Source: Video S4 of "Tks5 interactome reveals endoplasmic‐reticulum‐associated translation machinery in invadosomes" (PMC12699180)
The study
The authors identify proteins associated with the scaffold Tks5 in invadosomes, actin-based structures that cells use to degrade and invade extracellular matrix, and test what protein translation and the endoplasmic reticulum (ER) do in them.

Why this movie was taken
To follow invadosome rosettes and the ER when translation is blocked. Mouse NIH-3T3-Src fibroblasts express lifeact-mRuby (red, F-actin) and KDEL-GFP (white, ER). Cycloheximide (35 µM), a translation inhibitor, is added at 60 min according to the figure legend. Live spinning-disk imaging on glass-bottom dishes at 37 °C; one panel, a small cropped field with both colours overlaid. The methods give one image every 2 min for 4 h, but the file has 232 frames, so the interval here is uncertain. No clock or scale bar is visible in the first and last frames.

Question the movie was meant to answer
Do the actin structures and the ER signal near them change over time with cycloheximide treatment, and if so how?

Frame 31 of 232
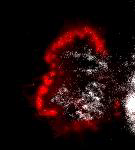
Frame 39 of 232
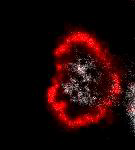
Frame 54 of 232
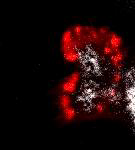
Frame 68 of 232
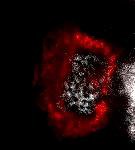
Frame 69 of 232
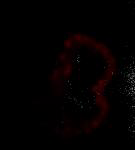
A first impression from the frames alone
The eventual fission plane seems to be marked by recurrent weak points long before the split. Frames: the cell-body rim breaks near its middle in 28, the structure separates near that level into an arc and a ring in 48, the outer rim has a gap there in 54, the inner rim is notched in 61, broken in 67 and bent inward in 70, and the final split in 74-80 falls at about the same level. The ring re-fuses repeatedly, yet the weak zone returns. Inference: a lasting local feature, such as a myosin II cable, an adhesion-poor strip, membrane curvature or the pressing cell-body ER, may carry memory through actin turnover. Published work links rosette fission to myosin II contraction, but a pre-marked plane is my guess.

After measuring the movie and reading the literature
Actin rings part-split and heal before dividing
In both rings of invasive actin that were measured up to division (one drug-treated, one untreated), the rim had opened and resealed near the later division site, but whether those early gaps truly predict the site, and what causes them, is not shown.

A rosette is a ring of actin protrusions that some cells use to digest matrix. The first reader proposed that the place where it divides is marked in advance by weak points. The test that this most needs, gaps nearer the final plane than the ring's midpoint, was run in S4 and failed on both sides. What survives is narrower.

In both rosettes that I measured up to division (2 of 2), the rim had opened and resealed near the later division site. In S4 (frames 25-88 viewed; measured) the outer rim opened at the final level in 3 of 13 gap events: frames 32-33, 45-46 and 53-56. Its most-open level was y 71, and division came at y 69-70 from frame 77. The other ten events lay elsewhere. The cell-body rim opened broadly, most often at y 87. Just before division the largest outer gap was 20 pixels too low, and it healed.

In untreated Video S1, one elongated rosette, chosen after viewing, had its cell-body rim open at one off-centre zone in 57 of 60 frames. In frames 40-41 it split completely there, re-fused at 42, and divided at 82. So one rosette did this without cycloheximide. But the gap was nearly permanent rather than recurrent, the final split was wide and soon centred near the midpoint, and another gap competed. Only one of the two rosettes shows a complete aborted split. In S3b a recurrent gap preceded collapse, not fission.

The cause is untested. I infer a geometric account, two stable poles with a poorly filled waist and an inward-bending free edge, with ER and cytoplasm entering on the cell-body side. The midpoint of an elongated shape remains a serious rival. Myosin or an adhesion-poor strip was not imaged.

Kuo et al. (PMC5765046, opened) already describe enlargement, concavity and cleavage in these cells and propose polarized myosin II contraction. Resealing and an aborted split are what the passages read do not describe. The source paper calls this movie collapse. Its Fig. 6A shows the two-lobed state without comment, and by eye its T120 and T180 panels match frames 73-74 and 58-59, the reverse of the file's order.

The result is modest: rosette division can be started and undone near one place. Many untreated elongated rosettes, with a midpoint null and myosin and adhesion markers, are needed.

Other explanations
1. Midpoint of an elongated ring: about 35% as the whole account, raised because S4 does not exclude it and the widened S1 split is near the midpoint. Against: the S1 gap peak and aborted split are about 23 px off-centre, and the S4 outer rim is rarely open at the midpoint.
2. Cell-body rim opens where ER and cytoplasm enter: about 35% as the cause of the cell-body-side gaps (may coexist). For: S4 gaps concentrate toward the cell body (24-26% of frames in those sectors), ER runs through the opening in frames 30-37 and 55-56, and the S1 persistent gap is also on the cell-body side. Against: frames 59 and 63 have gaps with little ER. Direction of cause untested.
3. Free edge retracting between two adhesive corners: about 35%, overlapping with the best explanation; seen as an inward-bent edge in 54-56; needs an adhesion marker.
4. Lasting molecular mark such as a myosin II cable: about 10%; untested and untestable in these files.
5. Cycloheximide as cause of the pattern: about 5-10%; one untreated rosette shows a similar sequence.
6. ER overlay hiding actin: under 5% for the outer rim, about 10% for single right-side gaps.
Shares overlap.

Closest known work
PMC5765046 (opened), Kuo et al. 2018, Biogenesis of podosome rosettes through fission. Same: Src-transformed NIH3T3 cells; rosettes enlarge, become concave and cleave; concavity is called a hallmark of fission; single and double concave forms; myosin light chain at the convex side; BDM reduces fission. Left as new, in two rosettes: opening and resealing before division, and one complete aborted split that re-fused near the later split. Neither was described in the passages read.

PMC12699180 (source, opened): same movie, described as collapse; no gap analysis found.

PMC9678364, PMC3857171, PMC5062568, PMC5773524: seen only as search results, not opened.

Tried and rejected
Final plane against midpoint in S4: no difference on either side. Whole-perimeter clustering: threshold-dependent, not relied on. ER overlay as the cause: not supported for the outer rim. Cycloheximide as a requirement: not supported, from one untreated rosette. A recurrent gap as sufficient for fission: contradicted by S3b, where the sector at 270-360 degrees was open in about half of the first 48 frames and the ring collapsed. S3a: modest gaps, at most 28% per sector, no split in sampled frames.
Not run: a formal null in S1; the second elongated S1 rosette, viewed only in sampled frames; the remaining S1 rosettes. Cannot be run here: myosin and adhesion tests.

